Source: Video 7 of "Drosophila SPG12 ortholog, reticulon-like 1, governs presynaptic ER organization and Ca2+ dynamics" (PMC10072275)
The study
Rtnl1 is an ER-shaping protein, related to a human gene mutated in Hereditary Spastic Paraplegia. The authors compare wild-type and Rtnl1-mutant larvae and ask how losing it affects ER organization, calcium handling and transmission at motor nerve terminals.

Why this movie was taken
It is the wild-type example for ER calcium in Type Is motor terminals (muscle 1, segments A4-A6) of a dissected third-instar larva. Green is ER-GCaMP6-210, a sensor inside the ER lumen (brighter when lumenal calcium rises); magenta is tdTom::Sec61β, an ER membrane marker; overlap looks white. Both are expressed in the motor neuron with Is-GAL4. The cut nerve is held in a suction pipette and stimulated at 40 Hz; the label "STIM" marks the stimulation period. Single panel, widefield, 10 frames per second, bath with 1 mM calcium. The clock runs from 00:00 to 00:39 (seconds). Scale bar 10 µm.

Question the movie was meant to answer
Does calcium in the ER lumen of wild-type Is boutons change with nerve stimulation and, if so, in which direction, when and for how long?

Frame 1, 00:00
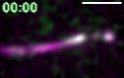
A resting type Is motor axon terminal lies on muscle 1, its boutons threaded by a continuous, fine ER network running in from the axon. Sec61β marks the ER membrane along the whole stretch, including a bright swollen region and a separate round varicosity joined to it by a faint link, probably a thin ER-containing neck too dim to resolve here. ER-GCaMP6-210, a low-affinity sensor suited to the high calcium of the lumen, is weak along most of the strand and strongest in that swollen region, where Sec61β is also bright. That bouton may simply hold more ER, so the difference need not mean a higher calcium concentration.

In neurons generally, SERCA pumps fill the ER, while ryanodine and IP3 receptors can release calcium from it. Action potentials open voltage-gated channels, and the entering calcium drives vesicle fusion. The ER could then gain calcium by pumping some of this load, or lose it through release, and 40 Hz nerve stimulation will test which dominates. With the nerve cut, the axon gets no motor commands from the CNS, and no STIM label is present, so this frame gives the unstimulated baseline, with Sec61β as the reference for movement or focus changes.

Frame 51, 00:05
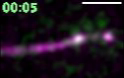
The terminal is unstimulated, yet ER-GCaMP6-210 loses roughly a sixth of its signal in the swollen bouton, and about as much or somewhat more along the axon, over these five seconds. Most of the loss comes early and the fall then flattens. Sec61β fades only slightly, so neither defocus nor loss of ER explains it. The decline affects every stretch and starts with the recording, so it is most likely bleaching or light-induced dimming of the sensor rather than calcium leaving the lumen, although a small real loss cannot be excluded. Resting lumenal calcium is therefore probably steady, with SERCA uptake balancing leak and any resting release, but a nearly flat signal cannot show how fast calcium is cycling.

Flicker from moment to moment rides on this decline. The sensor patches that come and go beside the axon have no matching Sec61β and are background noise.

Sec61β keeps the same layout and faintly bridges the gap to the round varicosity throughout, which supports a thin ER-containing neck. A real response will have to reverse the sag, exceed the flicker and last.

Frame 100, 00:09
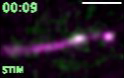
The motor axon is only now starting to be driven at 40 Hz: STIM has just appeared, so at most a few action potentials have reached the terminal and no lumenal response should be visible yet. Over the preceding five seconds the early decline of ER-GCaMP6-210 has slowed to a shallow drift, so the level just before the train is the fair baseline for the swollen bouton, axon and varicosity alike.

In other work on fly motor terminals, cytosolic calcium quickly reaches a peak around such a train while the lumenal sensor responds more slowly (PMC7438849). Entry through voltage-gated channels has therefore probably begun, though no cytosolic sensor is present to show it. If store release dominates, the lumen should drop during the train. If SERCA uptake dominates, it should rise, probably with a delay.

Sec61β holds its layout and keeps marking the link to the round varicosity, strengthening the case for a continuous ER-containing neck.

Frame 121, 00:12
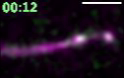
The motor axon has just finished its 40 Hz train, about 80 action potentials in roughly 2 s, and its ER lumen may have lost a little calcium before recovering. About one second into the train ER-GCaMP6-210 sinks by about a seventh over the terminal as a whole for half a second, then returns to its pre-train level before STIM goes off. The dip is deeper than the resting swings and appears in the swollen bouton, round varicosity and axon farther back, though hardly in the axon entering the bouton. Sec61β does not dip with it, so defocus is unlikely.

A brief release through ryanodine or IP3 receptors, outrunning SERCA, could produce this. Earlier work saw small, sharp decreases right after stimulation in about a tenth of nerves (PMC7438849). The dip is small, so I hold it with modest confidence.

The lumen shows no net gain by the end of the train. The round varicosity and proximal axon look richer in sensor just as STIM ends, but one frame is within the flicker. Sec61β keeps its layout, so the ER is not remodelling.

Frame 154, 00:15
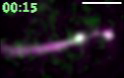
The ER of the whole terminal is now gaining lumenal calcium, and the gain builds after firing has stopped. ER-GCaMP6-210 lifts above its pre-train level within the first second after STIM ends. By 14-15 s it is about 35% higher in the swollen bouton, about 25% higher in the round varicosity and proximal axon, and about half higher along the axon leading to the bouton. Sec61β is unchanged or slightly lower in the same places, so neither focus nor extra ER explains the rise.

SERCA is probably pumping in calcium left by the train. In other fly terminals cytosolic calcium peaks within the first couple of seconds and decays over several seconds, while the lumenal signal climbs for five seconds or more (PMC7438849), so a rise still building three seconds later fits that lag. Mitochondrial release or store-operated entry could also feed it. This movie cannot separate these, and a lumenal pH change could also brighten the sensor.

The bouton is the easiest place to see the gain because it holds the most ER, but proportionally the axon gains at least as much, so uptake is not confined to the bouton.

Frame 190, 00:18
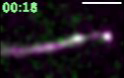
The terminal's ER goes on gaining lumenal calcium about six seconds after firing stopped. ER-GCaMP6-210 in the swollen bouton is about 40% above its pre-train level and seems to level off, but its core now reaches the brightest value the movie can display, so a further rise there would be hidden. The places that are not limited this way keep climbing: by the end of this interval the axon entering the bouton is about 85% above rest, the axon behind it about 70%, and the round varicosity and proximal axon about half above rest.

Continued SERCA uptake from residual cytosolic calcium probably explains this, perhaps topped up by mitochondrial release or store-operated entry. The axon's gain is unlikely to be mere blur from the bouton, because it extends far back along the strand. It could come from local uptake or from calcium spreading through the continuous lumen, and no moving front is visible to favour the second.

Moment-to-moment swings in all these places are flicker on a raised level. Sec61β shows no ER remodelling.

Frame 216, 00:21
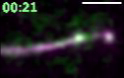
The terminal's ER is still filling about nine seconds after firing stopped, with no sign of returning to rest. From 19 to 21 s ER-GCaMP6-210 averages about half above its pre-train level in the round varicosity, about 70% above in the proximal axon and nearly double along the axon between it and the swollen bouton. The bouton stays at least 40% above rest, but its display limit hides any further gain, and its dip near 19 s is flicker.

A rise this long after so short a train means uptake still exceeds leak and release. Most of the cytosolic load has probably cleared by now, so the late gain may draw on slow residual calcium, on mitochondria or on store-operated entry, all of which would enter the lumen through SERCA.

Bleaching of the Sec61β tag does not explain the shifting balance: Sec61β has hardly fallen in the bouton, varicosity or axon, while the sensor itself has become brighter. Sensor signal just beyond the bouton at 21 s resembles the background patches, so it is not evidence of calcium spreading.

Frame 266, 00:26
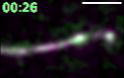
The ER along the whole terminal keeps accumulating lumenal calcium about 14 seconds after firing stopped. ER-GCaMP6-210 is now about two-thirds above its pre-train level in the round varicosity, about 80% above in the axon entering the swollen bouton, and roughly double farther back. The rise is slowing but has not stopped. The bouton remains raised by about half, with its core at the display limit, so its dips near parity with Sec61β around 22 s and 24 s are flicker and not the start of a decline.

The round varicosity's gain is therefore a sustained response, shared with the rest of the axon. A store that is still filling this long after a 2 s train probably loses calcium only slowly, with SERCA recapturing much of what escapes and perhaps drawing on store-operated entry.

The neck carries both markers, fitting a continuous lumen, but no wave of sensor signal travels along it. In the most proximal axon Sec61β has also brightened slightly, so a small part of the gain there may come from focus. Sec61β otherwise shows no ER remodelling.

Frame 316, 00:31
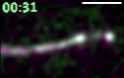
The terminal's ER is still gaining lumenal calcium about 19 seconds after firing stopped, though more slowly, and no part of it is emptying. ER-GCaMP6-210 has risen a little further in the round varicosity, to about 80% above its pre-train level, and in the axon entering the swollen bouton, to about twice that level. Farther back, the axon holds more than twice its resting signal. The bouton is about half above rest and also slightly brighter than at 22-26 s, so its changing balance with Sec61β is flicker near the display limit.

The slowing suggests that SERCA uptake is coming into balance with leak and resting release at a new, higher level. Local uptake along the axon, or calcium evening out through the continuous lumen, could both make the gain so widespread. No front travels along the axon to tell them apart, and earlier work also saw no propagating lumenal wave (PMC7438849).

Sec61β keeps its layout and brightness, so the gain is not ER remodelling or loss of the reference tag.

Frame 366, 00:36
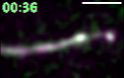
The terminal's ER has nearly levelled off with its extra lumenal calcium retained, about 24 seconds after firing stopped. ER-GCaMP6-210 changes little from 32 to 36 s: it stays roughly 85% above its pre-train level in the round varicosity, double in the axon entering the swollen bouton and more than double farther back. The bouton remains at least 60% above rest, with its core at the display limit, so its brief slip toward parity at 36 s says nothing about emptying.

A 2 s train thus leaves the store raised for more than ten times its own length. Earlier fly work likewise found lumenal signals that return only slowly, sometimes over minutes (PMC7438849). Leak and resting release are probably slow relative to SERCA recapture, though store-operated entry could be helping to hold the level.

The varicosity's swings around 34-35 s are flicker on a sustained gain. Sec61β marks the neck in most frames and has not dimmed appreciably in the bouton, varicosity or axon behind, so there is no remodelling and no need to invoke loss of the tag.

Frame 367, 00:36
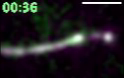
The terminal's ER keeps its raised lumenal calcium about 25 seconds after firing stopped. In this single frame ER-GCaMP6-210 is within the usual flicker of its recent level in the swollen bouton, round varicosity and axon, so nothing has filled or emptied. A store that holds steady this long probably leaks slowly and is topped back up by SERCA.

The bouton and varicosity have both shifted about half a micron toward the proximal axon, with their spacing kept. The two markers move together, and steps of this size have occurred since the train, so a small muscle movement or mechanical jitter is the likely cause rather than ER remodelling. The sensor-rich look of the axon just entering the bouton is no greater than its frame-to-frame noise, and I would not read it as calcium spreading.

The round varicosity is near parity with Sec61β only because its sensor signal has nearly doubled since rest, and Sec61β still marks the neck.

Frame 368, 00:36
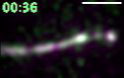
The terminal's ER keeps its raised lumenal calcium within this same second. ER-GCaMP6-210 in the swollen bouton is unchanged from a moment ago within the flicker, and the axon and round varicosity also remain well above their pre-train levels, so the store still probably leaks slowly against SERCA recapture.

The bouton and varicosity have moved back away from the proximal axon together by a little over half a micron, keeping their spacing. A brief tug and recoil, perhaps from the muscle beneath, explains this better than any change in the ER. The axon entering the bouton looks slightly less sensor-rich, but the change is smaller than its normal frame-to-frame noise and gives no evidence of calcium moving into or out of the axon.

The neck still carries faint signal from both markers.

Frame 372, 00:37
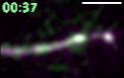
The terminal's ER still holds its raised lumenal calcium about 25 seconds after firing stopped. ER-GCaMP6-210 in the swollen bouton dips once and strengthens within this fraction of a second, a swing no larger than its usual flicker, and slow leak with SERCA recapture remains the likely explanation for the sustained level.

A stretch of axon well behind the bouton looks sensor-dominated at 37 s. That axon has been more than twice as bright as at rest for several seconds, so this is a flicker on a real, lasting gain and not a sudden local refill, and no front links it to the bouton. The round varicosity varies around a level that also stays well above rest.

The bouton and varicosity shift toward the proximal axon, partly recover and shift again together, so the tug I described was not a single event. Small muscle movements or mechanical jitter could cause this, whereas the ER layout and neck persist. Sensor patches beside the bouton lack matching Sec61β and are probably background.

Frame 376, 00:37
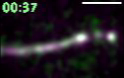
The terminal's ER still holds its raised lumenal calcium about 25 seconds after firing stopped. ER-GCaMP6-210 in the swollen bouton slips in the last moment, but by no more than earlier dips, so this is not evidence of emptying, and slow leak with SERCA recapture remains the likely explanation.

The axon stretch behind the bouton that had turned sensor-dominated loses that dominance within a tenth of a second. Only that brief peak was flicker: the stretch remains more than twice its pre-train level, so its slower calcium gain stands. The round varicosity swings from frame to frame in the same way around a sustained gain.

The bouton and varicosity move away from the proximal axon together, keeping their spacing, which again fits small muscle movement or jitter. The neck keeps faint, variable signal from both markers, with no sign of ER remodelling.

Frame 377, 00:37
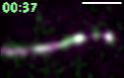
The terminal's ER still holds its raised lumenal calcium about 25 seconds after firing stopped. ER-GCaMP6-210 in the swollen bouton recovers slightly from the dip that closed my last note, as expected of flicker on a steady level in a store that leaks slowly while SERCA recaptures much of the loss.

The bouton and round varicosity move together toward the proximal axon by roughly half a micron, as in the earlier tugs. The axon entering the bouton looks more sensor-rich in this frame. One frame of that size is within the stretch's noise, so the frame adds nothing to the gain already established there, which has kept it at about twice its resting level. No calcium front is visible.

A faint spot midway along the neck carries some of both markers, so it probably belongs to the axon's ER rather than to background. The round varicosity also stays well above rest.

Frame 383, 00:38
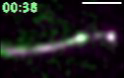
The terminal's ER still holds its raised lumenal calcium about 26 seconds after firing stopped. ER-GCaMP6-210 in the swollen bouton wavers and recovers, flicker on a sustained gain that fits slow leak and SERCA recapture.

The axon entering the bouton also only wavers, around about twice its pre-train level, while the bouton and round varicosity drift together away from the proximal axon. Its brief sensor-rich moments match neither direction of movement consistently, so they are best read as noise on a real, steady gain, with no calcium front visible.

The spot midway along the neck shows both markers, strengthening the case that it is axonal ER. The round varicosity stays between parity and slight Sec61β dominance, which still means much more lumenal sensor signal than at rest, when Sec61β clearly outweighed it.

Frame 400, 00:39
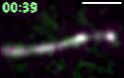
The terminal's ER still holds extra lumenal calcium as the recording ends, about 27 seconds after firing stopped. From 38 to 39 s ER-GCaMP6-210 remains at least 60% above its pre-train level in the swollen bouton, whose core is at the display limit. The round varicosity has roughly doubled, the axon entering the bouton has doubled, and the axon farther back holds well over twice its resting signal. All of them only flicker, so I see no emptying, and slow leak against SERCA recapture remains the likely reason.

Sec61β in the bouton, varicosity and axon behind is about as bright as before the train, so loss of that tag does not create the shift. In the most proximal axon it has brightened a little, so focus may add to the gain there. The neck keeps both markers, and no calcium front is visible.

In this terminal, then, lumenal calcium appears to rise throughout the terminal after the train, following at most a brief, small dip during it, and to outlast the movie. SERCA uptake of entering calcium is the likeliest cause, although a lumenal pH change could also brighten the sensor.

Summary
The type Is motor axon carries a continuous ER network into its boutons. SERCA fills this store, while leak and release channels empty it. Over the resting 10 s the lumenal sensor sagged, mostly in the first few seconds, probably from bleaching, while Sec61β barely changed. The nerve then fired at 40 Hz for about 2 s (9.9-11.9 s). About one second into the train, sensor signal may have dipped by about a seventh for half a second and recovered. From 12 s it rose along the whole terminal, was clear by 14-15 s, kept climbing at a slowing rate to about 31 s and nearly levelled off to 39 s.

At the end, sensor signal was at least 60% above its pre-train level in the swollen bouton, about double in the round varicosity and entering axon, and well over double farther back. Sec61β stayed close to its pre-train brightness except for a modest gain in the most proximal axon, so neither tag bleaching nor ER remodelling explains the rise. The likeliest cause is SERCA pumping in calcium that entered during firing, followed by slow loss.

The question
Yes: lumenal calcium appears to rise. The last two seconds before STIM give the baseline and the frames from 12 s on show the gain. Direction is well supported, because it appears in bouton, varicosity and axon while Sec61β does not follow. Onset above baseline falls at or within a second after the end of the train. The rise builds for nearly 20 s and lasts at least 27 s after firing. Its full duration is unknown because recording ends first. The bouton's core reaches the display limit from about 15 s, so its apparent early plateau and true size cannot be read. One terminal gives no variability, and lumenal pH or slow drift without stimulation is not controlled here.

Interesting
1. The store keeps filling long after firing. In earlier fly work the cytosolic signal decayed over several seconds, while the lumenal signal peaked five or more seconds after stimulation and returned slowly, sometimes over minutes (PMC7438849). Residual calcium, mitochondria or store-operated entry may feed this late uptake, and a raised store could act as a memory of recent firing. I am confident of the lag and persistence, unsure of source and function. Cytosolic and lumenal imaging together, with SERCA blocked or Stim/Orai knocked down, and a second train before and after decay, would test these.

2. The gain is terminal-wide, and proportionally at least as large in the axon as in the bouton. Earlier work found similar lumenal responses in axons and terminals and no propagating wave (PMC7438849), which favours local uptake along the axon. The most proximal axon rises later here, but display limits in the bouton and a focus change in the proximal axon could exaggerate that. Region-by-region traces from unsaturated recordings would test it.

3. The brief dip during the train may be store release outrunning uptake. It exceeds the resting swings but is small and weak in the entering axon, so my confidence is modest. The Rtnl1-mutant type Is recording from this study shows a much larger drop, about 30%, during its train, while the wild-type Ib recording rises during its train. Many terminals, with ryanodine or IP3 receptors blocked, would show whether the dip is real and whether losing Rtnl1 enlarges it.

